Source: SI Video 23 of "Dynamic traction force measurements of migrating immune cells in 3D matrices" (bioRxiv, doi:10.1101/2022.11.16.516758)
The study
The authors develop a method and open-source software (Saenopy) that measures how cells deform a surrounding 3D fibre matrix and computes the forces from this. They apply it to natural killer (NK) cells and other cell types.

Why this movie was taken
It shows a human NK cell of the NK92 line inside a 1.2 mg/ml collagen gel, as a 3D rendering; no drug treatment is stated. Green is the cell, stained with calcein AM and segmented by thresholding. Brown is collagen, imaged by confocal reflection and filtered to highlight fibres. Coloured arrows are matrix deformations; the colour bar runs from 0 (dark blue) to 0.8 µm (dark red). White lines outline the imaged volume, 123 × 123 × 40 µm. There is a single panel. Image stacks are 1 min apart; the printed clock runs from 00 to 52 min. The viewing angle and zoom of the rendering differ between the first and last frames, so apparent shifts of the whole box are not sample movement.

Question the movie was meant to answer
How do the cell's shape and position change over time in the collagen, and does the surrounding matrix deform, and if so when and where?

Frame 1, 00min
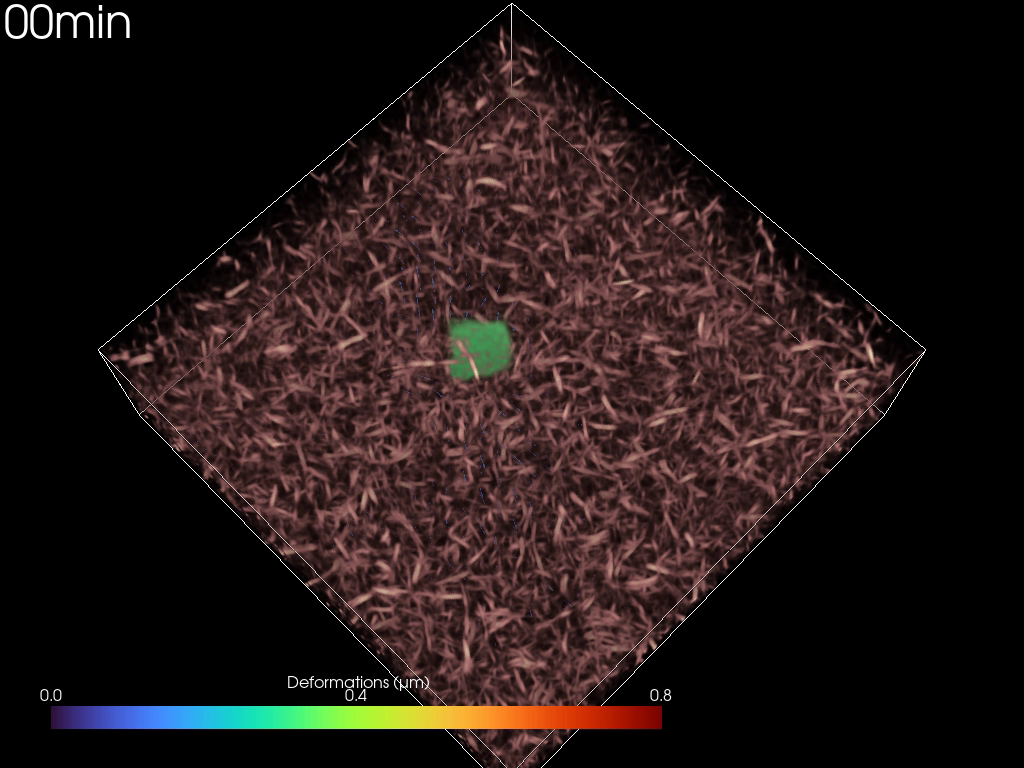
A single natural killer cell of the NK92 line sits in a mesh of collagen fibres, the kind of tissue-like space that killer lymphocytes must cross to reach their targets. In other work, immune cells in 3D gels usually move in an amoeboid way: actin polymerisation and actomyosin contraction push the front forward and squeeze the cell body and stiff nucleus through pores, with only weak, short-lived adhesion and no need to digest the matrix. Pores in gels of about this density are typically a few micrometres wide, narrower than the cell body, so moving requires the cell to deform itself, the fibres, or both. The experiment asks whether the cell also pulls on the matrix for traction, using fibre displacement as the readout.

At the start, the cell is compact and roughly equiaxed, about 13 µm across by the scale of the box, with no obvious leading protrusion or trailing tail; its blocky outline may owe something to thresholding. Fibres run in many directions and cross in front of the cell, so it is embedded in the network. Only a few faint arrows near zero surround it, so the cell is exerting little detectable force on the matrix. Calcein retention indicates that it is alive, so it is probably between pulls rather than inactive.

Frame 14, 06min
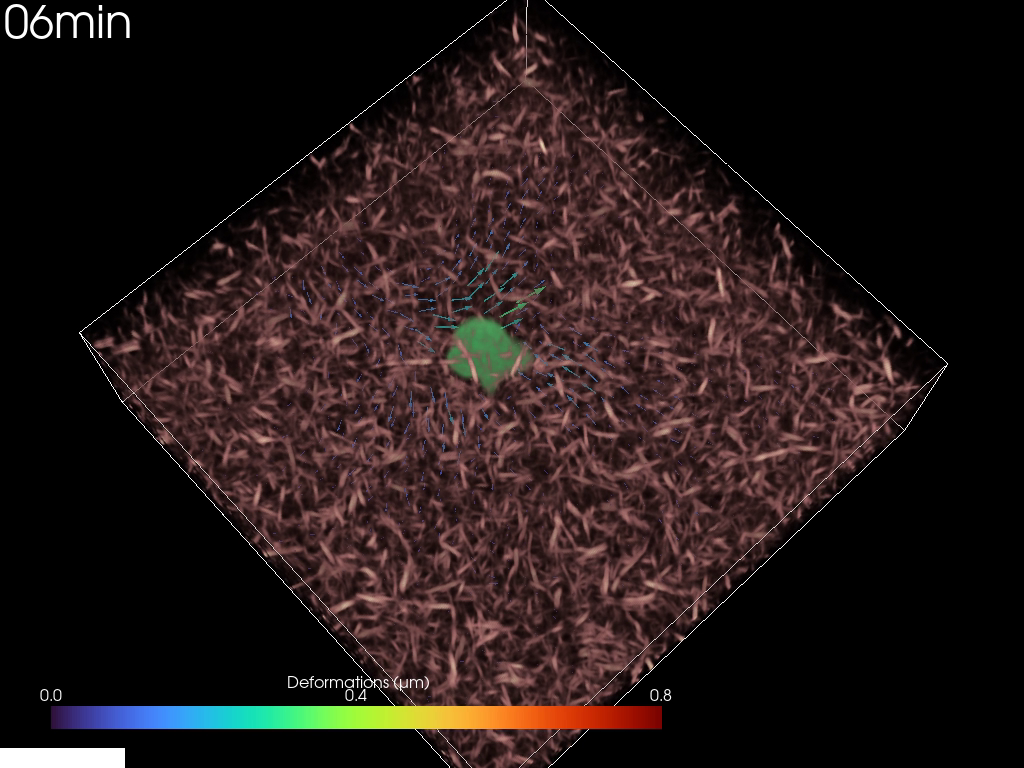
The cell has begun to engage the matrix, first in a brief lean at 02 min and then with a short protrusion at 06 min. At 02 min it elongates and shifts about 2 µm toward one flank, and is back by 03 min. Fibres beside the bulge sweep along with it, and fibres several micrometres beyond the opposite side move away from the cell, by up to about 0.3 µm. A short pull or shove by the body could do this, but the arrows are almost gone by 03 min, so a measurement error in that one stack is not excluded.

Between 05 and 06 min the cell becomes asymmetric: it extends a lobe a few micrometres long on one side and a small point on another, probably by local actin assembly. Fibres beyond the new lobe shift toward the cell, as expected if the lobe has gripped them and actomyosin is pulling. On other flanks fibres sweep past or away from the cell, again by up to about 0.3 µm, so the field is not a uniform inward pull; it probably combines traction with pushing by the body. Weaker shifts reach tens of micrometres because connected fibres transmit the load.

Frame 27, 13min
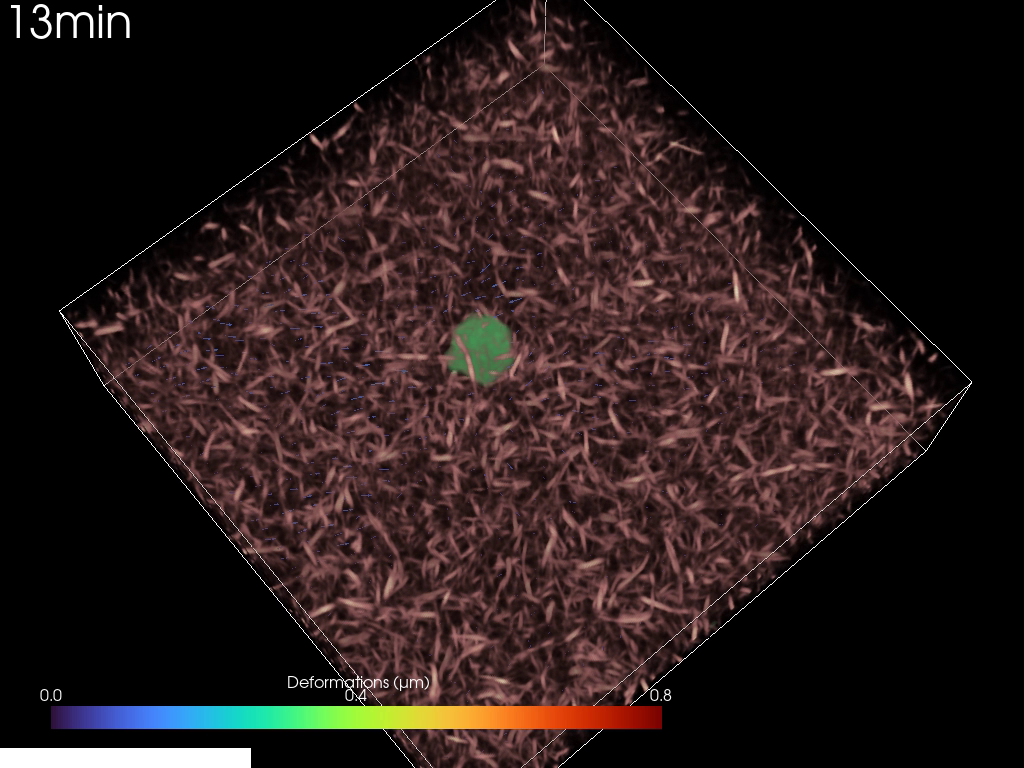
The cell's engagement with the matrix ends without migration: it abandons the probe and returns to a compact, nearly round state. At 07 min the side lobe reaches slightly farther, yet the arrows have almost vanished. By 08 min the lobe is gone, and the fibres beyond its former tip now shift weakly away from the cell, opposite to their movement at 06 min. That fits loaded fibres recoiling as the lobe lets go; actin disassembly and cortical contraction probably withdrew it.

The fibres do not return all the way. Those visible around the cell keep a little under half of their 06 min shift through 12 min. The fading arrows therefore more likely report change from minute to minute than distance from rest, and some load may be held or the collagen slightly rearranged; collagen gels can be remodelled irreversibly by cell traction (PMC5635002).

The cell keeps reshaping, bulging on the opposite side at 10 min and showing a small point there at 12 min, without a strong new response. It remains beside the same crossing fibres, indicating no net advance. The faint, scattered shifts at 13 min could be noise or drift.

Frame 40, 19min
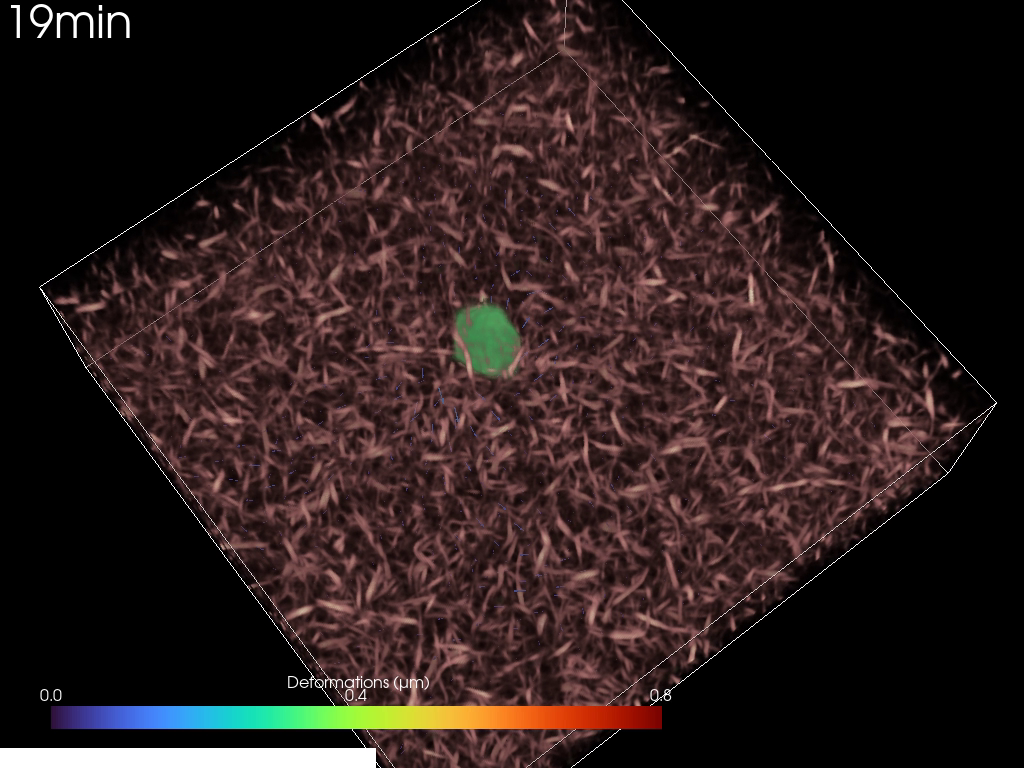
The cell is still probing in place: it spreads sideways, draws itself in again and gains little or no ground. Nearly round at 13–14 min, it widens at 15 min as blunt bulges form on opposite flanks, stays broad and irregular through 16–17 min, then is compact again by 18–19 min. Local cortical actin growth or pressure-driven blebbing could form such bulges, and actomyosin contraction probably reverses them; no label here separates these.

The matrix responds briefly at the start and end of this cycle, and in opposite directions. At 15 min fibres beside one flank slide along it one way, by up to about 0.2 µm; at 18 min, as the cell rounds up, fibres beside the same flank slide back the other way by 0.2–0.25 µm, fading by 19 min. A bulge that drags neighbouring fibres as it forms and lets them return as it withdraws would give this reversal, though a second tug is possible. The broad shape at 16–17 min adds little new displacement, so shape change need not move the matrix. The same crossing fibres still border the cell, so it has not set off through the gel.

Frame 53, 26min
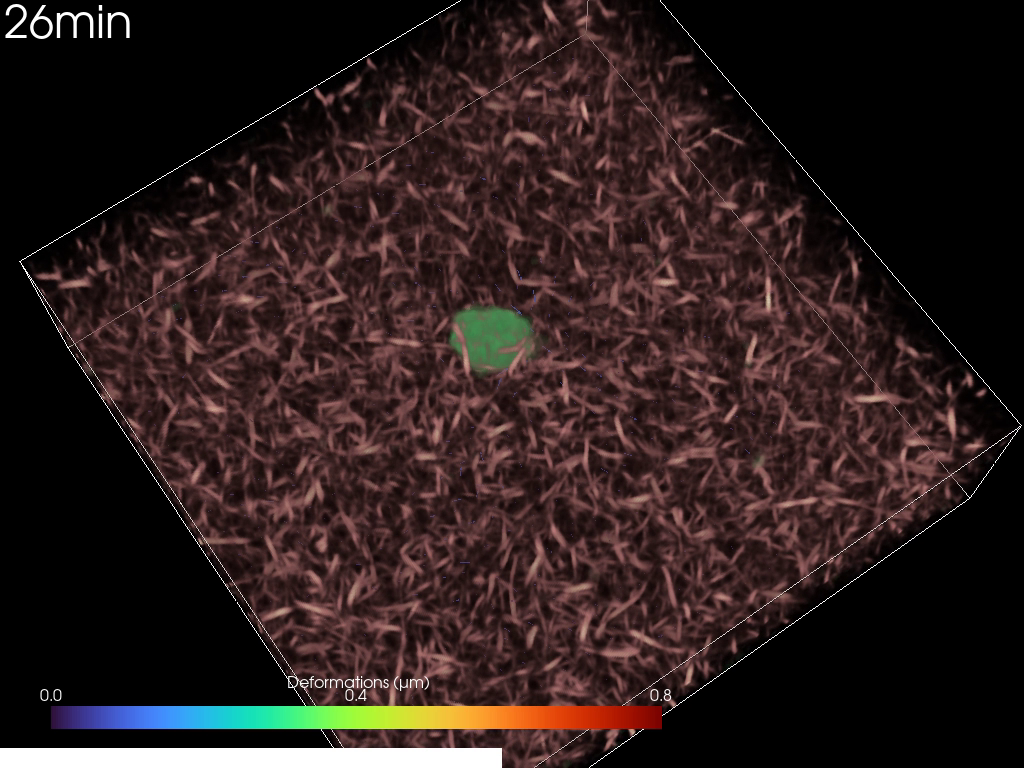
The cell makes another round of probing, mostly along one axis, and again gains no net ground. Compact at 20 min, it forms a small corner at 21 min. By 22 min that corner has drawn back while a blunt lobe pushes out on the opposite side. The body is elongated along this axis at 23 min, and by 24 min a lobe a few micrometres long stands where the corner had been. It is gone by 25 min. Such fast gain and loss fits local actin-driven extension followed by cortical contraction, though a bleb is not excluded.

The matrix barely moves while the lobe stands at 24 min. It responds when this side withdraws: at 22 min, as the corner retreats, and again at 25 min, as the lobe collapses, fibres just outside that side shift toward the cell and along its flank by about 0.2 µm. The repeated direction suggests that the retreating edge tugs fibres it had gripped; elastic recoil after outward pushing remains possible. At 22 min weaker, mostly outward shifts also appear beyond the opposite side, where the new lobe is. By 26 min the cell has broadened sideways with little displacement, still behind the same crossing fibres.

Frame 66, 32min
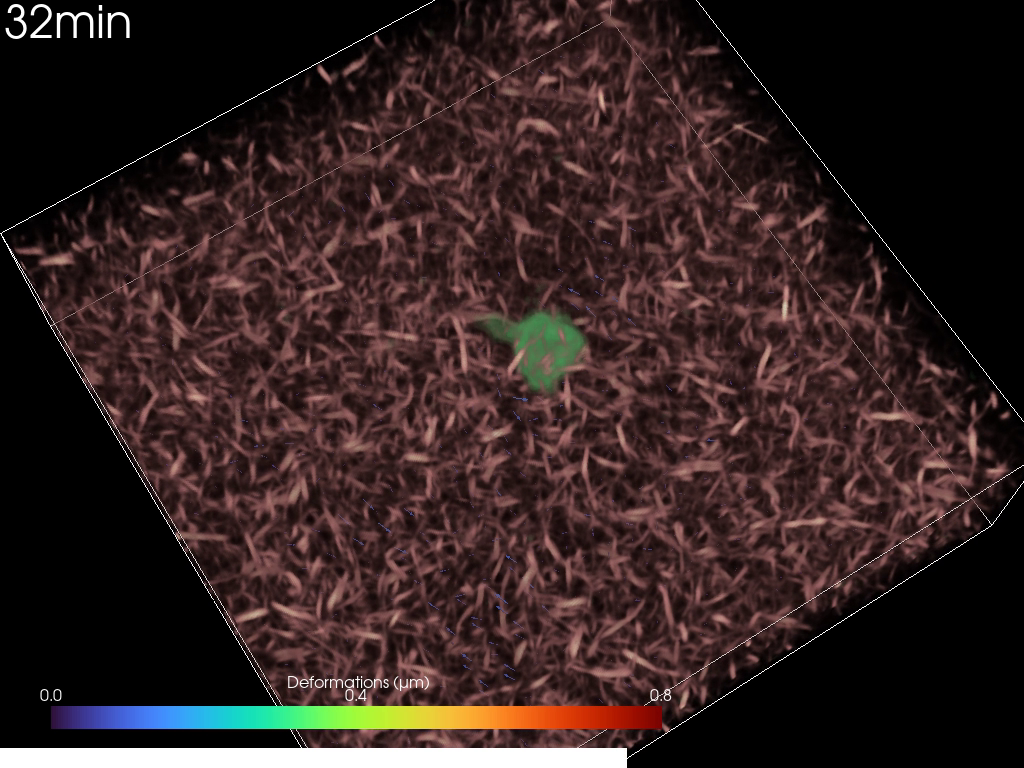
The cell now migrates: it squeezes through a gap in the collagen and pulls on the matrix as its body crosses. At 27 min a lobe emerges beyond the crossing fibres that had bordered it. By 28 min the lobe rivals the rear in size, joined by a narrow waist, and fibres ahead of it already move toward the cell by up to 0.2 µm, so the pull begins at the front. By 29 min most of the body has crossed, trailing a thin tail; its centre has advanced about 9 µm, somewhat less than one body length.

At 29 min fibres ahead and behind move toward the cell, by 0.2–0.3 µm, with weaker shifts tens of micrometres away. This two-sided inward field fits actomyosin contraction against gripped fibres, probably helping to drag the nucleus, unlabelled here, through the waist. Pushing alone would drive fibres outward.

The arrows nearly vanish by 30 min, leaving a few weak outward shifts beside one flank. The visible fibres, however, keep roughly half of their 29 min shift through 32 min. The arrows thus more likely report change from the preceding minute, and the pull was probably partly held, or left the collagen rearranged, rather than released at once. The tail meanwhile thins and shortens without a new strong pull.

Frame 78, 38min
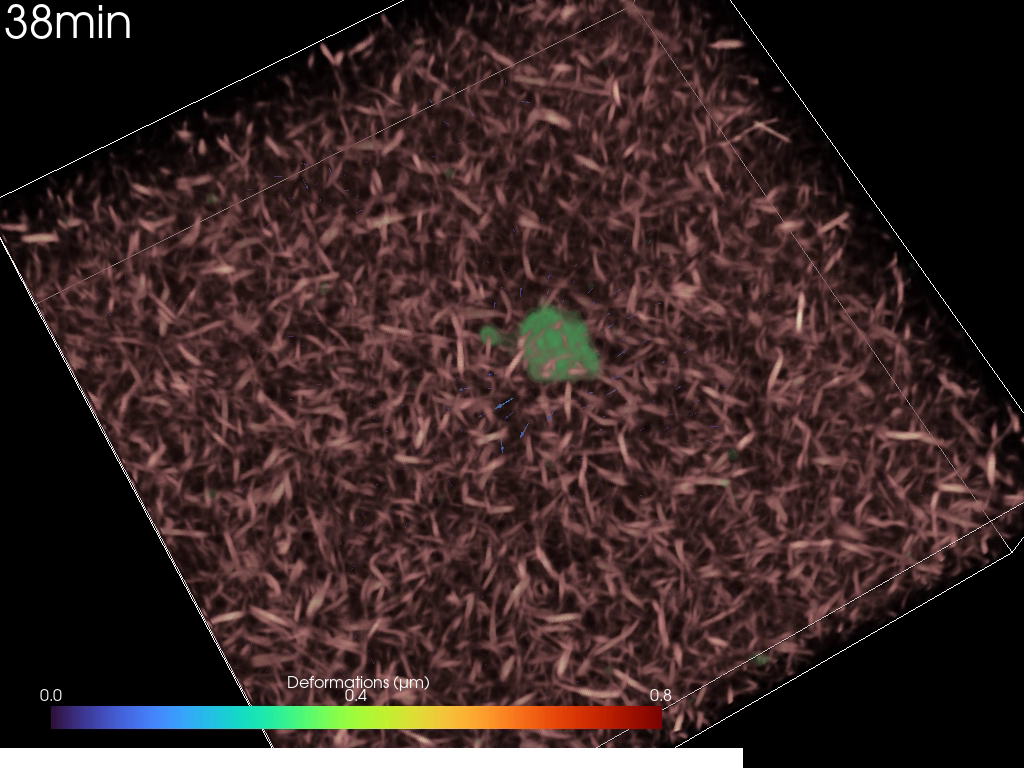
The cell pauses after its crossing: the body settles beyond the gap and keeps probing while its tail stays caught behind. The tail refills at 33 min and then thins; by 38 min its end is a rounded knob at nearly the same place among the fibres, joined to the body by a faint, thin bridge. The body has moved only about a micrometre farther away. The rear is probably held by adhesion or trapped in a pore while cortical contraction drains its cytoplasm; a bridge too thin to resolve could also mean it is pinching off.

The body sends out two short-lived probes in different directions. A lobe opposite the tail at 35 min would extend the same path, but it is lost by 36 min. At 37 min the body is drawn into a point on one flank, and by 38 min this has gone too, leaving it broad. Fibres just beyond the point's tip shift outward at 37 min by roughly 0.1–0.15 µm, as a pushing tip would cause, and a few beyond the opposite flank also move outward at 37–38 min. These shifts are close to the noise, so pushing is only a tentative reading, but no new inward pull like that at 29 min appears.

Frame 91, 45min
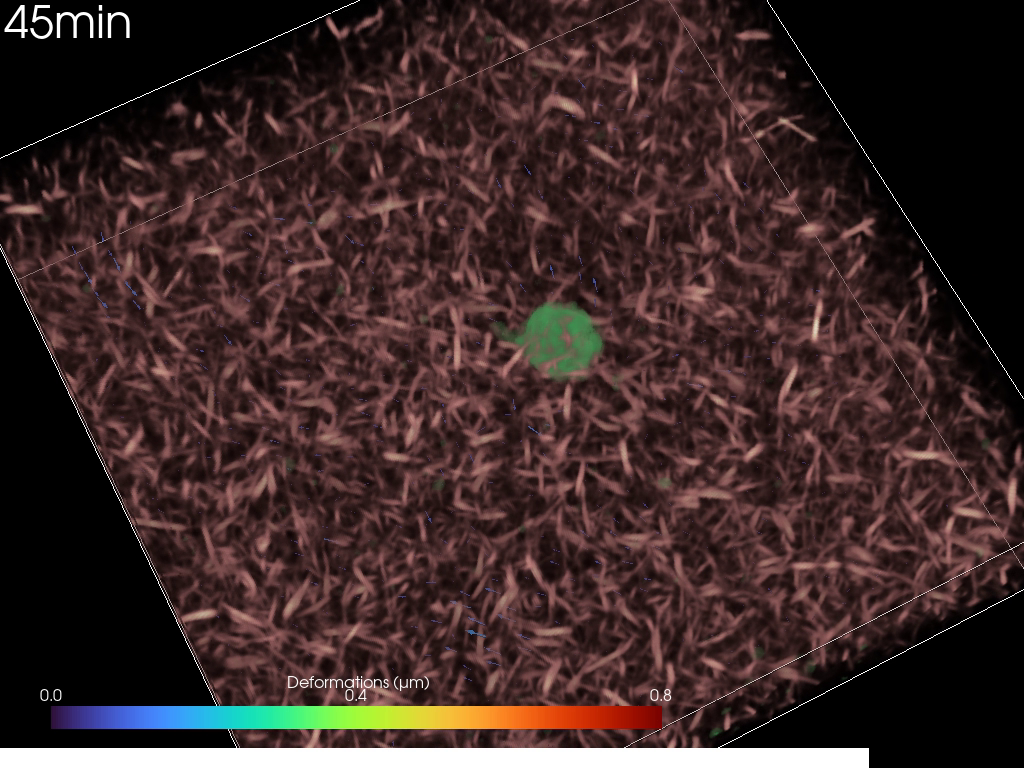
The cell stays parked beyond the gap, reshaping in place while still tethered by its tail. The tail thickens and joins the body broadly at 39 min, shrinks to almost nothing by 41 min, is a rounded knob again at 42–43 min and is visibly reconnected at 44 min, so it is not pinching off. Cytoplasm is therefore probably shuttling through a narrow, continuous neck as cortical tension shifts between body and rear. By 45 min the tail is only a short, faint strand and the body is nearly round, so its contents have probably drained forward, though earlier refilling means this may not be final.

The body's corner opposite the tail at 39–40 min and its point on one flank at 42 min are both lost, without net advance. The matrix moves little. The shifts at 38 min fade, a few fibres beside the tail move toward the body at 42 min, and at 44 min a weak patch, roughly 0.1–0.2 µm, moves inward on and past the flank away from the tail as the body rounds up. That could be a small pull or fibres following the retreating surface. The scattered, distant arrows at 45 min are probably noise or drift.

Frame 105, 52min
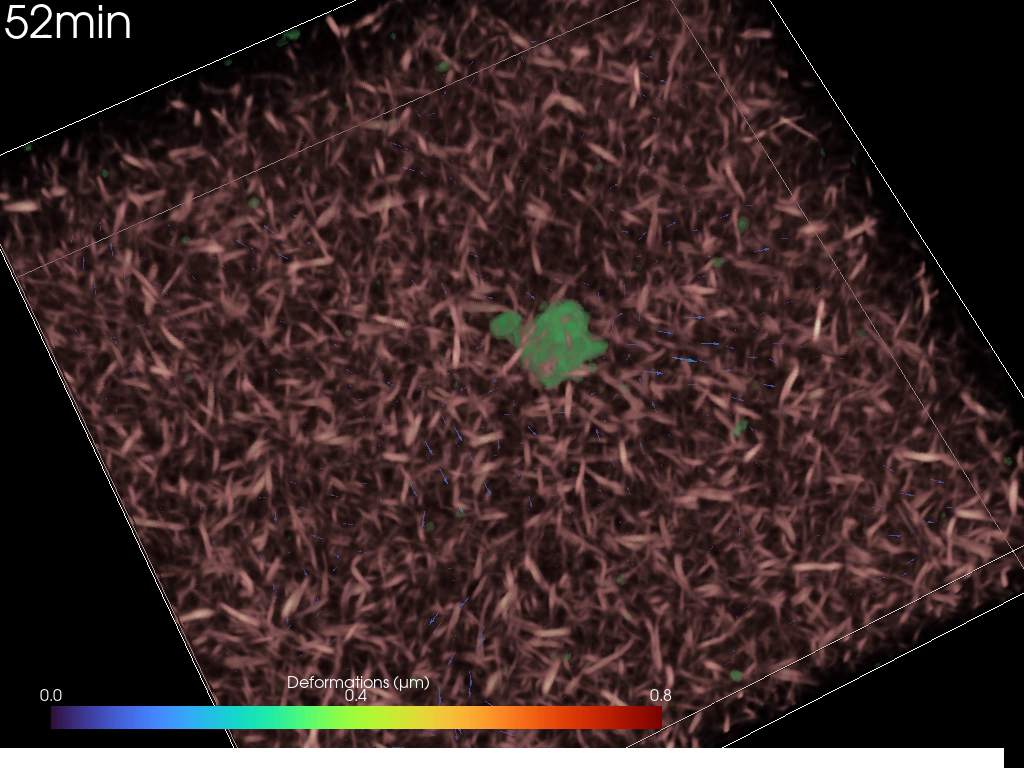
The cell ends the recording still parked beyond the gap, with its rear still extending back through the fibres. The drainage at 45 min was temporary. The tail refills by 47 min, is broken into a small knob and specks at 48 min and a faint wedge at 49 min, then swells into a clear knob at 50 min, thins at 51 min and is a knob again at 52 min. This repeated refilling, now within one or two minutes, supports cytoplasm being squeezed back and forth through a constriction, probably by changing cortical tension. Stray specks that also pass the threshold make the knob's exact size uncertain.

The body sends a short point up one flank at 46 min, a thin one from the opposite flank at 48 min, and a blunt corner opposite the tail at 52 min. The two points are soon lost and none brings net advance. Beyond the last corner, fibres shift outward by 0.1–0.15 µm, perhaps a weak push. But a patch beyond one flank moves outward at 49 min, inward at 50 min and outward again at 51 min, at about 0.1 µm; this may be a small tug and recoil or measurement jitter. No inward pull as wide or as strong as at 29 min recurs.

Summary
An NK92 cell in collagen must fit through narrow pores, probably by actin-driven extension and actomyosin contraction, though neither is labelled. For 26 min it probed without advancing. A brief lean at 02 min and a short lobe at 06 min each came with fibre shifts of up to about 0.3 µm in mixed directions; both shapes were soon lost. Later bulges and lobes also collapsed, with shifts of about 0.2 µm as they formed or withdrew (15, 18, 22 and 25 min). At 27–29 min the cell squeezed through a gap beside the same crossing fibres, passing from a lobe to a two-part, waisted shape to a body with a thin tail, and advanced about 9 µm, somewhat less than one body length. Fibres ahead moved inward at 28 min, then fibres ahead and behind by 0.2–0.3 µm at 29 min, by far the most extensive field of the movie and consistent with contraction against gripped fibres. From 30 to 52 min the body stayed beyond the gap while its tail, still lodged behind, repeatedly thinned and refilled.

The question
The movie answers this partly. Shape and position are clear: the cell reshapes almost every minute but relocates once, at 27–29 min (compare 26 and 38 min). The matrix does deform, in brief episodes: mixed fields at 02 and 06 min, a wide inward pull at 28–29 min, and weaker patches at 15, 18, 22, 25 and 44 min. Shifts near 0.1–0.15 µm, including those at 37–38 and 49–52 min, cannot be separated from noise. The arrows fade within a minute, but the visible fibres keep a sizeable part of their shift for minutes after 06 and 29 min. The arrows therefore probably show minute-to-minute change, and their absence does not prove that force was released. One cell cannot show how typical this is.

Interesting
1. The tail empties and refills for about 20 min (nearly empty at 41 and 46 min; filled at 33, 39, 43, 47, 50 and 52 min). Cytoplasm may shuttle through a constriction as cortical tension changes. Confidence is moderate, since thresholding can hide a thin neck. Photobleaching the tail's dye and imaging a membrane marker would test continuity and flow; blebbistatin would test the role of myosin.

2. The fibres do not spring fully back after the crossing. The cell may hold its pull while parked, or the collagen may be permanently rearranged, as traction can do in such gels (PMC5635002). Confidence is moderate to low, because only the fibres nearest the viewer could be followed. Relaxing the cell with cytochalasin D at the end would separate held force from plastic change.

3. Matrix shifts accompany withdrawal of protrusions: outward at 08 min, back along the flank at 18 min, and toward the cell at 22 and 25 min. The first two suggest recoil, the last two a tug by the retreating edge. Confidence is low, with four weak events. Imaging every few seconds with F-actin and myosin reporters across many cells would show timing and direction.

